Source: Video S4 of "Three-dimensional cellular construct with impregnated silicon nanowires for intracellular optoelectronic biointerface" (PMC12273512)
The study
The authors embed free-standing, light-sensitive silicon nanowires in a porous scaffold, grow cells in it, and use a focused laser on a nanowire to stimulate a chosen cell. They compare communication between cells in flat and 3D cultures.

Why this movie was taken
It belongs to the test of myofibroblasts cultured without cardiomyocytes in the 3D scaffold. Cells are from neonatal rat hearts and loaded with Fluo-4, a dye that brightens when calcium rises. A spinning disc confocal images one focal plane, so cells above or below it are not seen sharply. One nanowire is hit with a 640 nm pulse (10 ms, 10 mW, spot about 0.3 µm). Left: Fluo-4 fluorescence (green). Right: the same field as relative fluorescence change (dF/F), apparently blue for low and red for high. No clock, scale bar or stimulation mark is visible in the frames supplied; the stimulated site and pulse time are not given.

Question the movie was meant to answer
Does calcium change after the light pulse, in which cells, and with what timing?

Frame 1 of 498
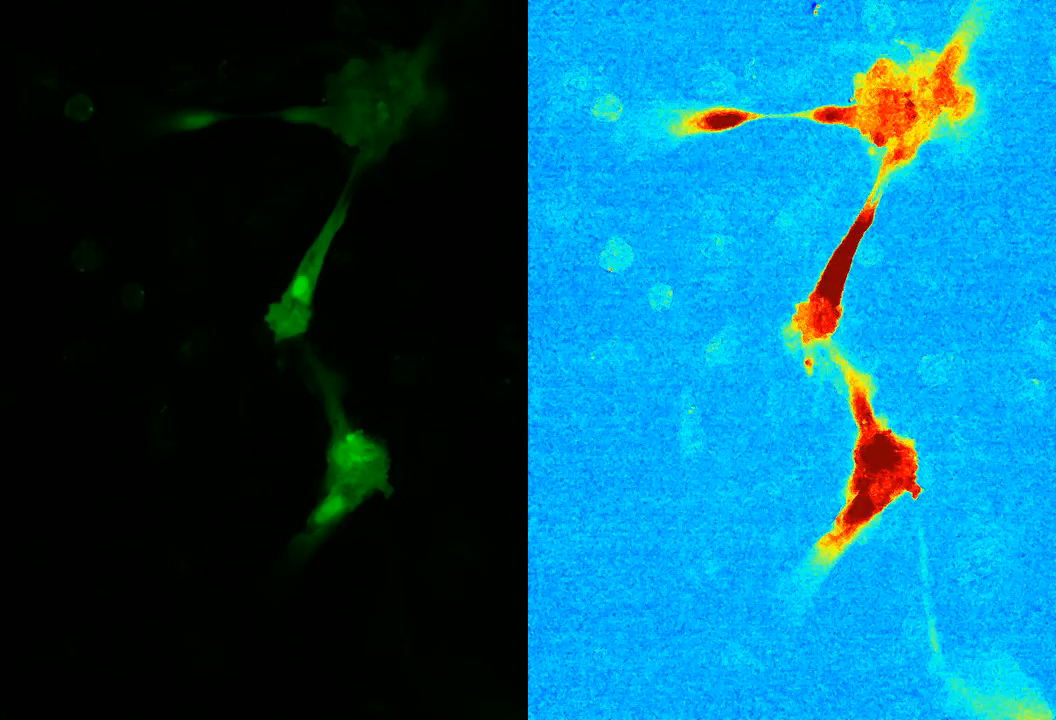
Cardiac myofibroblasts, grown here without cardiomyocytes, form a small open network in the 3D scaffold. Spindle-shaped cells stretch between two larger, lumpy clusters and a smaller one, and a thin process runs from the lowest cluster toward a faint cell that probably lies mostly out of the focal plane. Cells joined this way could pass signals, but the frame cannot show whether they have working junctions.

Myofibroblasts do not normally fire cardiac action potentials. In other work, their calcium rises through IP3-triggered release from the endoplasmic reticulum and entry across the plasma membrane, and spreads over seconds through connexin gap junctions or released ATP. The light pulse should disturb one cell's membrane through its nanowire, photoelectrochemically or by local heating, testing whether calcium rises there and then in its neighbours.

Fluo-4 is already uneven: the spindle cells and lowest cluster are brightest, the upper cluster dimmer. Compact bright spots inside spindle cells are probably nuclei, where Fluo-4 often looks brighter. The dF/F map is high in almost every dye-loaded cell and follows the raw brightness, so it probably reflects dye content and cell thickness, or the chosen baseline, as much as calcium. This single frame therefore establishes neither rest nor activation; later changes within each cell will be the evidence.

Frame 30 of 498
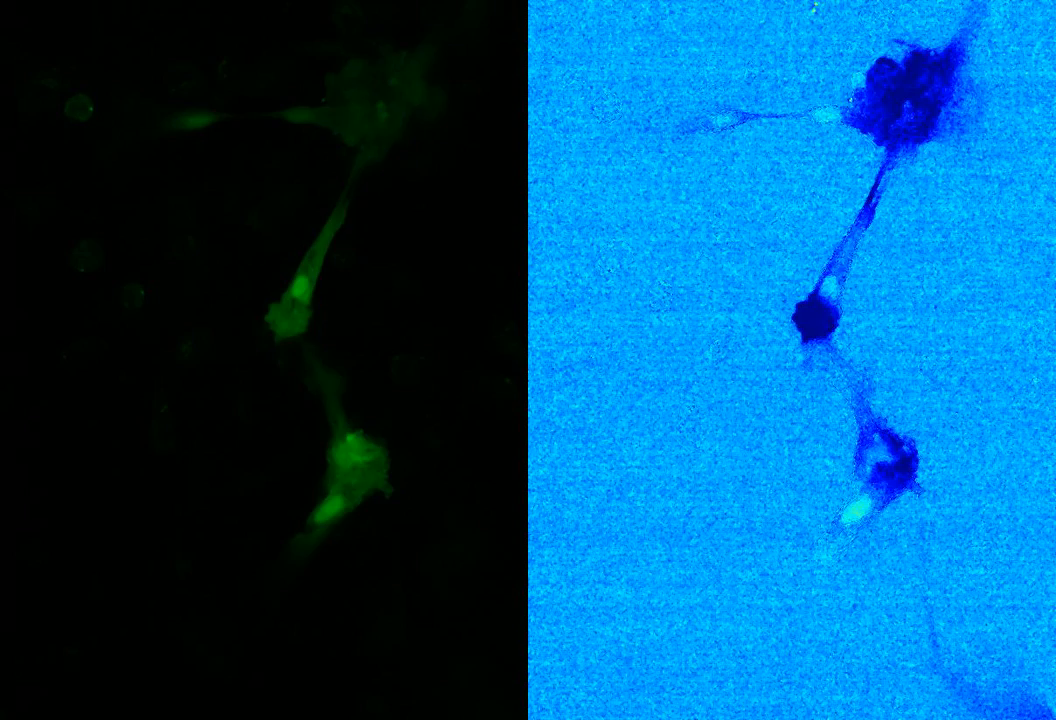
The clustered cells pulse while the spindle cells decline, then the whole network clears calcium. Raw Fluo-4 in the upper cluster and one side of the lowest cluster peaks three times, in step, near frames 9, 15 and 22; the small cluster rises to a broader high at about frames 15-20. The spindle cells mostly decline from frame 1 instead. Bleaching could add to a steady decline, but cannot produce repeated peaks.

Between frames 22 and 30 the three clusters lose roughly 40-50% of their raw signal almost together, and the long spindle cell loses less. Rounded bodies outside the network barely change, so calcium clearance explains the fall better than a focus or illumination shift. The shared timing suggests coupling or a common influence.

At frame 30, compact spots in the spindle cells stay near baseline while the surrounding cytoplasm drops below it. If these are nuclei, calcium may be leaving them more slowly, because pumps clear the cytosol first and nuclear calcium must escape through pores. The baseline probably averages active and quiet time, so it is not a resting level. The map's reversal shows that it reports more than dye content. No spreading front or identifiable response to the pulse is visible.

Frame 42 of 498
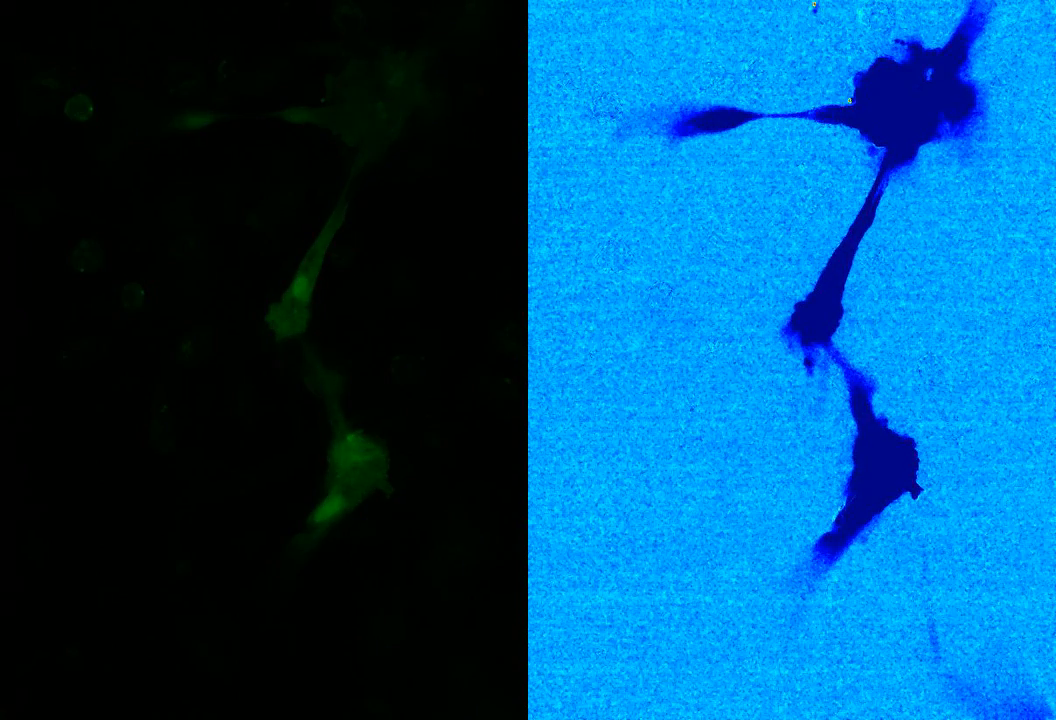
Calcium keeps falling throughout the connected myofibroblasts, with no rise that would mark a response to the pulse. The clusters were already well below baseline. The spindle cells' cytoplasm follows, and their compact spots drop below baseline by frames 32-36, last in the cell touching the upper cluster. If the spots are nuclei, this order fits calcium being pumped from the cytosol first and then draining through nuclear pores, though the spots also started higher.

Raw Fluo-4 falls by about a third in both the long spindle cell and the small cluster between frames 30 and 42, while small rounded bodies outside the network hold their signal. That makes calcium clearance the better explanation, with bleaching a minor part, although those bodies may be dead or autofluorescent and bleach differently. The faint, out-of-focus cell below the lowest cluster changes little.

From about frame 36, most of the network sits at the bottom of the dF/F scale, so the map can no longer show further decline or rank the cells there. The fall looks gradual and shared, without a travelling front.

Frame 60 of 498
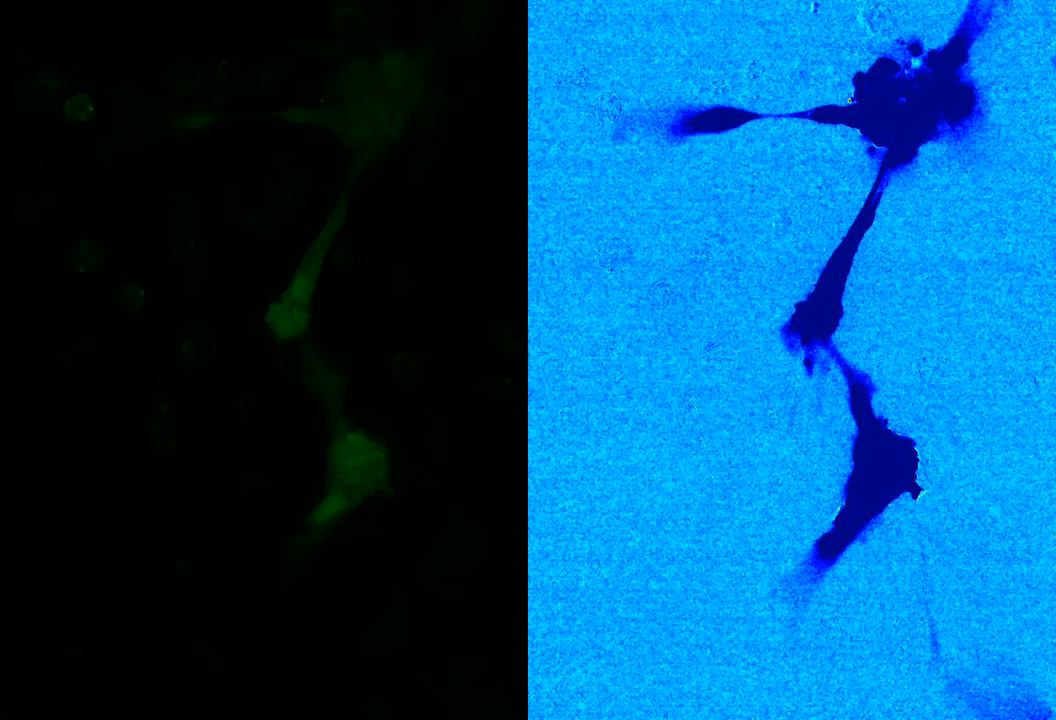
The spindle myofibroblasts stay in their low-calcium state, while the clusters stop falling and begin to turn upward. The slow decline continues in the spindle cells' raw Fluo-4 even though the dF/F map is already at its floor across most of the network. The compact, probably nuclear spots lose much of their contrast: the one in the long spindle cell stood out at frame 42 and nearly blends into its cytoplasm by frame 60. Bleaching alone should dim the nucleus and cytoplasm by similar fractions, so this fits nuclear calcium draining and equilibrating late.

The clusters reach their minimum by about frames 54-57. At frame 60, raw Fluo-4 is above that minimum in all three, by roughly 10-25%, although the map shows only a small patch at the upper edge of the upper cluster moving toward baseline from about frame 54. A small local calcium rise is therefore more likely than shifting blebs, and it is not confined to that edge. The spindle cells do not follow yet, so no propagating response to the pulse is evident.

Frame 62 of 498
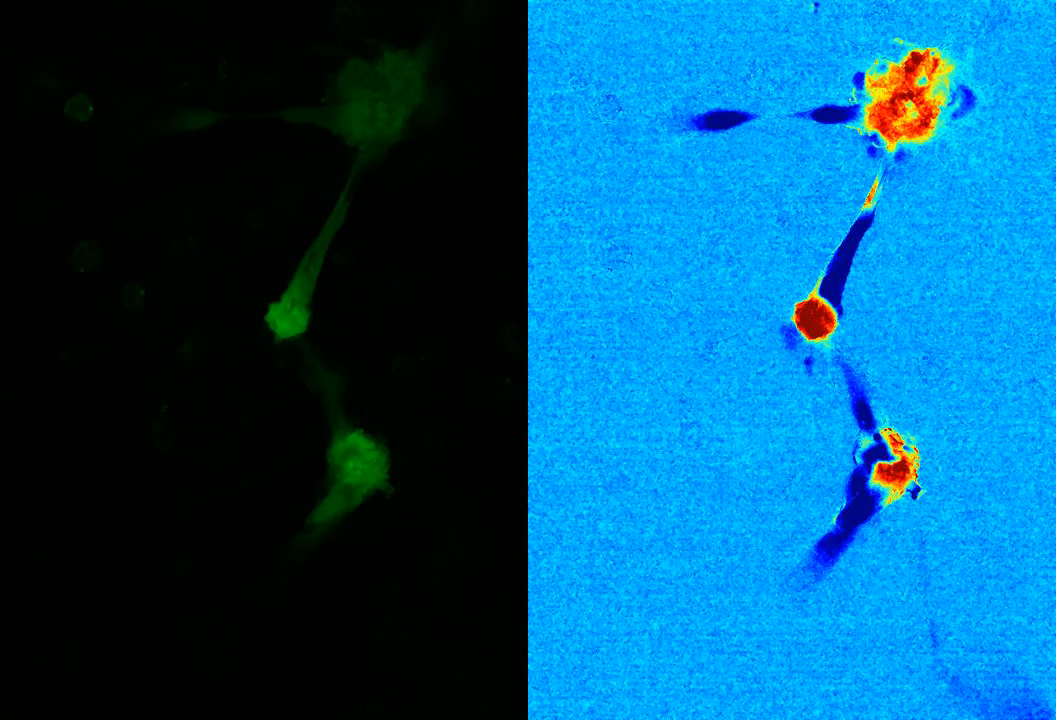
Calcium rises abruptly, led by cells inside the three clusters. Between two successive images, raw Fluo-4 more than doubles in the upper cluster, the small cluster and one side of the lowest cluster, and all three swing from the bottom of the dF/F scale to near its top. The rounded bodies outside the network do not change, so this is calcium release or entry rather than a focus or illumination change.

The spindle cells and the lowest cluster's tail look silent in the map, but only because they are still below its floor: their raw signal has begun to climb, most clearly in the long spindle cell. Light spilling from the bright clusters could add a little to that. A thin strand along the upper end of the long spindle cell rises with the clusters, and may be a separate process from one of them.

Such synchrony across separated clusters suggests electrical spread, possibly through a few contaminating cardiomyocytes, or a shared trigger, more than slow IP3 or ATP diffusion. Without the frame interval and pulse time, neither speed nor cause can be settled.

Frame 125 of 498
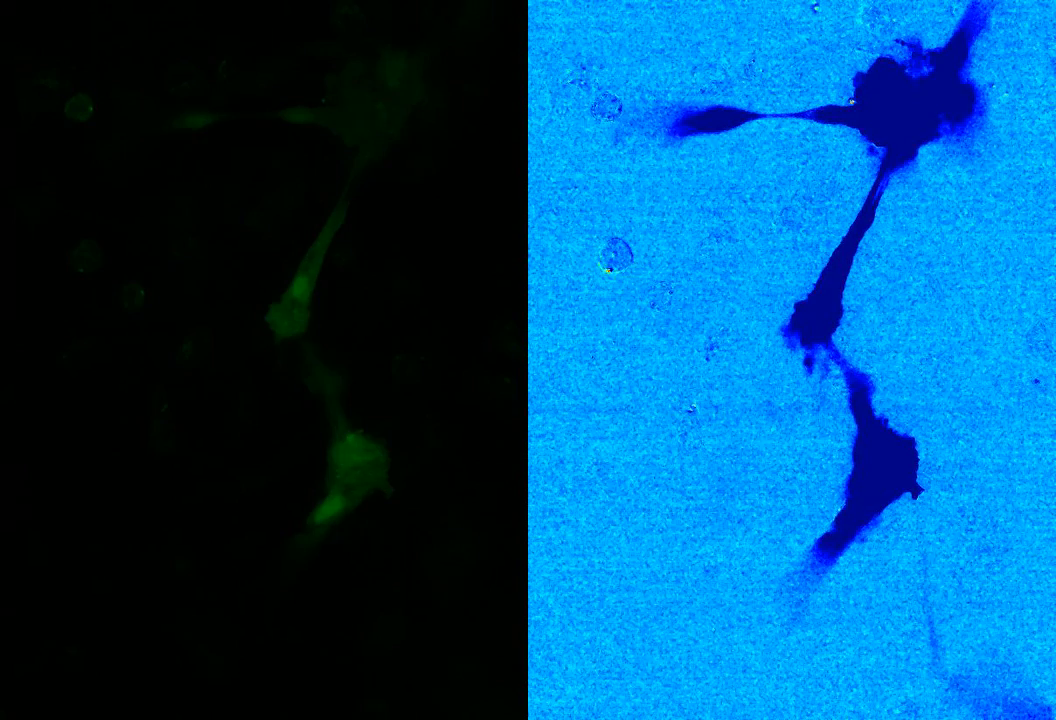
The follower cells complete the rise, and the clusters then beat repeatedly before the network clears. The long spindle cell, the pair beside the upper cluster, the lowest cluster's tail and the distant cell pass half of their rise by frames 64-67, only one to three images after the clusters. Such a short, graded lag fits signal passing outward from the clusters, while their smoother rises suggest slower release, entry or diffusion.

After a first large peak near frame 64, the upper and lowest clusters peak again near 80, 87, 95 and 103, in step. The spindle cells smooth most of these beats into one broad rise that has eased by frame 93. Rhythmic beats are more typical of cardiomyocytes than of myofibroblasts, so the clusters may contain some, but cell identity is not shown.

Between frames 104 and 115 the clusters fall to the map's floor; the pair and the tail follow more slowly and reach it by about 125. Rounded bodies hold their brightness, so this is clearance. The spindle cells' compact, probably nuclear spots stand out again, as expected if nuclei drain late. Recovery after the earlier low rules out bleaching as its whole cause, and nothing yet marks a light response.

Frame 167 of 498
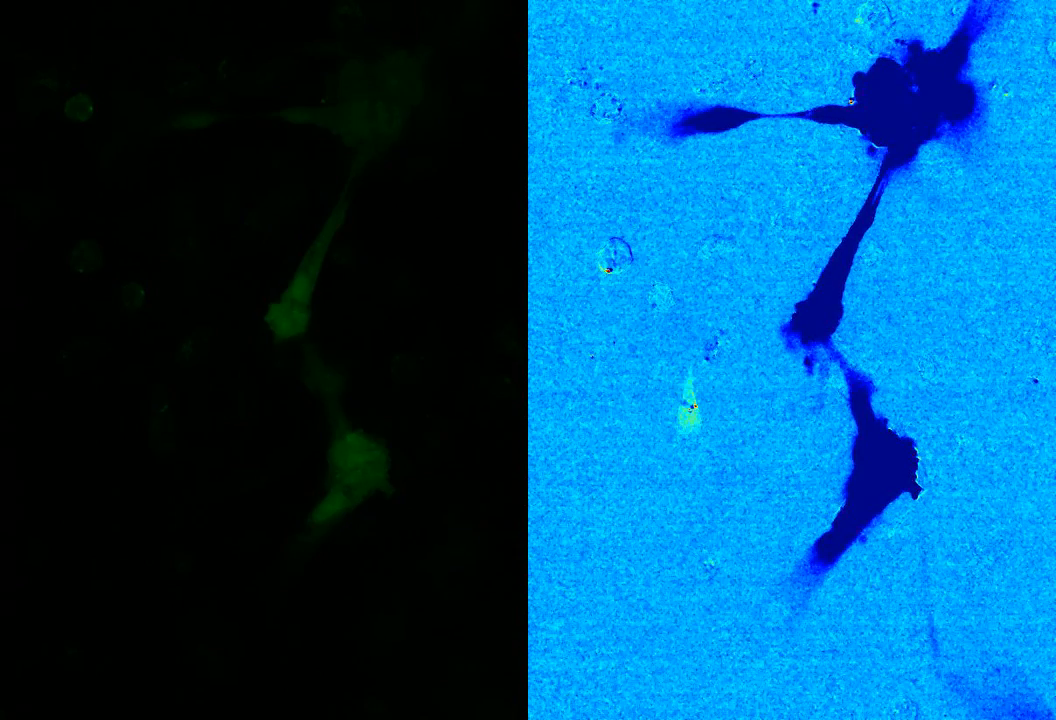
The network stays in its low-calcium phase, and a small isolated cell outside it suddenly raises its calcium at frame 167. Through frame 165 that faintly loaded cell is flat. In the next image it brightens by about a fifth, most strongly around a bright speck in its middle, in a teardrop shape. A nanowire often scatters light as a speck, and a one-step rise centred on it is what a light pulse on a nanowire should produce, so this is the best candidate so far for an evoked response. It would act by disturbing the membrane there, letting calcium in or releasing it from stores.

Other faint rounded bodies brighten by a few percent in the same image and start to fade, as they did when imaging began. A brief pause in imaging, letting dye recover from bleaching, could explain that, and a pulse may have been given then, but no mark proves it. The isolated cell's rise is clearly larger than this shared step.

In the network, the probable nuclei of the long spindle cell and the lowest cluster's tail fade into their cytoplasm by about frame 146, repeating late draining. At 167 the clusters' raw signal is slightly raised, by more than the shared step, so they too may be starting to respond.

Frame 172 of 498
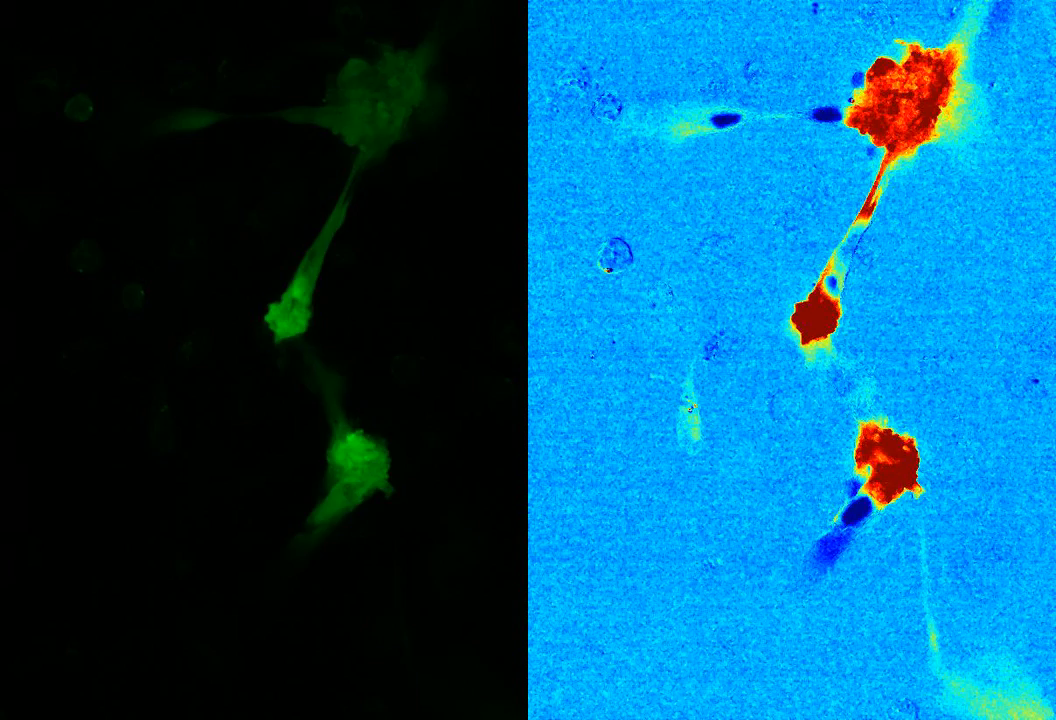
Calcium spreads through the isolated cell just as a new rise sweeps the network. In the isolated cell it was first raised around the central speck; by frames 170-172 it has reached the far end, where a compact, probably nuclear spot brightens, and a faint thin process. A signal that starts at a point and then fills the cell supports a local trigger, probably a light-struck nanowire.

All three network clusters begin to rise together at frame 169 and are near their peak by 170. Raw Fluo-4 in the long spindle cell is about half-way up by 172, with the distant cell, while the lowest cluster's tail lags. The leaders and followers are those seen near frame 62. This repeated order points to fast coupling among the clusters, probably electrical or from a shared trigger, with slower entry, release or diffusion in the followers.

Oval spots in the spindle cells stay low as their cytoplasm rises, and the one in the long cell shrinks from its rim inward. This supports nuclei filling late through their pores.

The network's rise comes one or two images after the isolated cell's. It could have been triggered by it or by the same light, but similar rises happened before, so a coincidence with spontaneous firing remains possible.

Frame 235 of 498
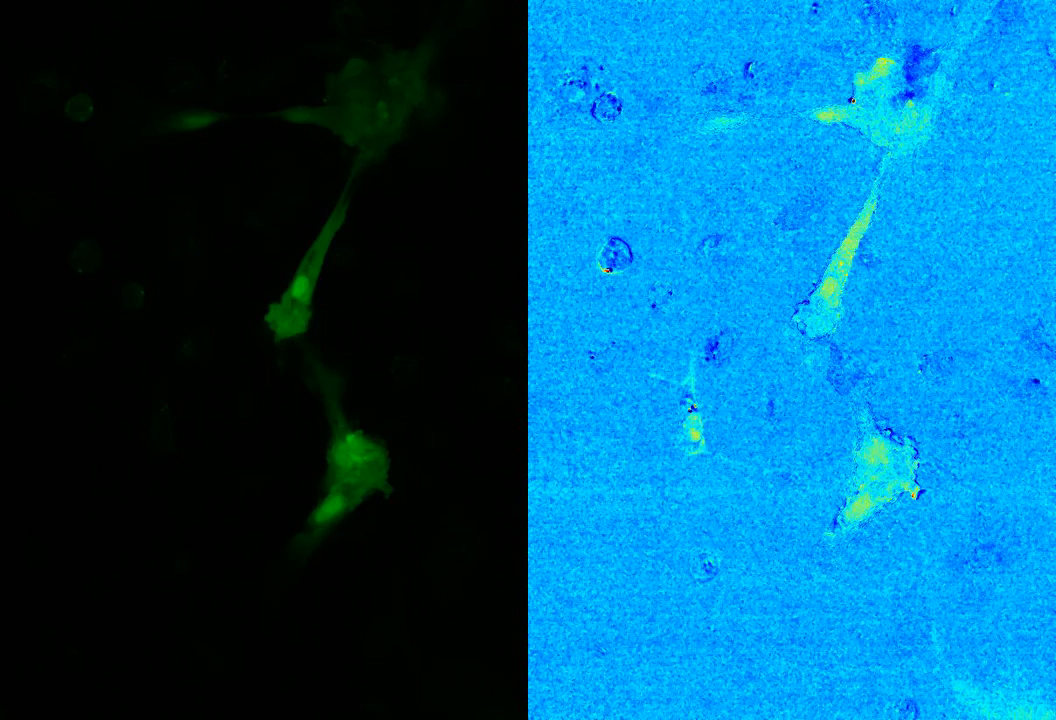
The second calcium rise spreads from the clusters into the followers, and the clusters then beat in a regular train. By frame 183 the clusters have eased from their first peak, while the long spindle cell and the lowest cluster's tail are strongly raised. The oval spots that were low at frame 172 are now above baseline, which strengthens the case for nuclei filling after the cytosol.

The upper cluster then peaks near 194, 205, 212, 221 and 229, about 7-11 frames apart, and the lowest cluster keeps step with it. The small cluster follows less cleanly, often an image later. The spindle cells show the beats only as small, late ripples on a raised level, so they filter the rhythm, probably because their calcium is released and cleared more slowly. Frame 235 falls in a trough between beats, which is why most of the network looks only slightly above baseline there.

In the isolated cell, calcium fills the far end by about frame 180 and stays raised, fading only slowly, with no sign of the network's beats. Its rise is therefore a separate, long-lasting response, and it does not set the rhythm.

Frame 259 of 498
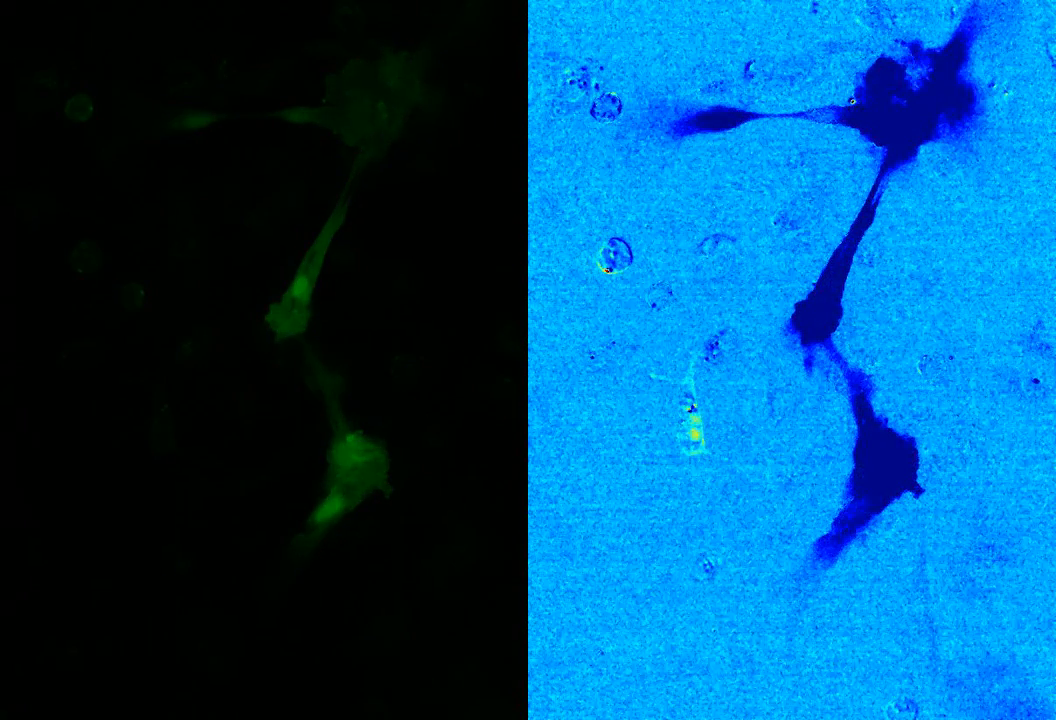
The network fires its last two beats of this active phase, then shuts down. The upper cluster peaks near frames 239 and 246, with all three clusters well above baseline and the spindle cells moderately so. The distant out-of-focus cell peaks a little after the first of these, near 242, consistent with a signal arriving late through its thin process. The small cluster stays highest through 247.

Calcium then falls everywhere within about eight frames. At 251 the upper cluster is already below baseline while the long spindle cell's body and the cell touching the cluster stay slightly above; by 255 the clusters are at the map's floor and most other cells are below baseline. Clusters thus lead both rise and fall, and compact, probably nuclear spots again stand out in raw Fluo-4.

The cells alternate active phases of repeated beats with quiet ones, perhaps as IP3 production or membrane excitability wanes. The isolated cell stays raised throughout, fading only slowly, so it appears independent of this rhythm.

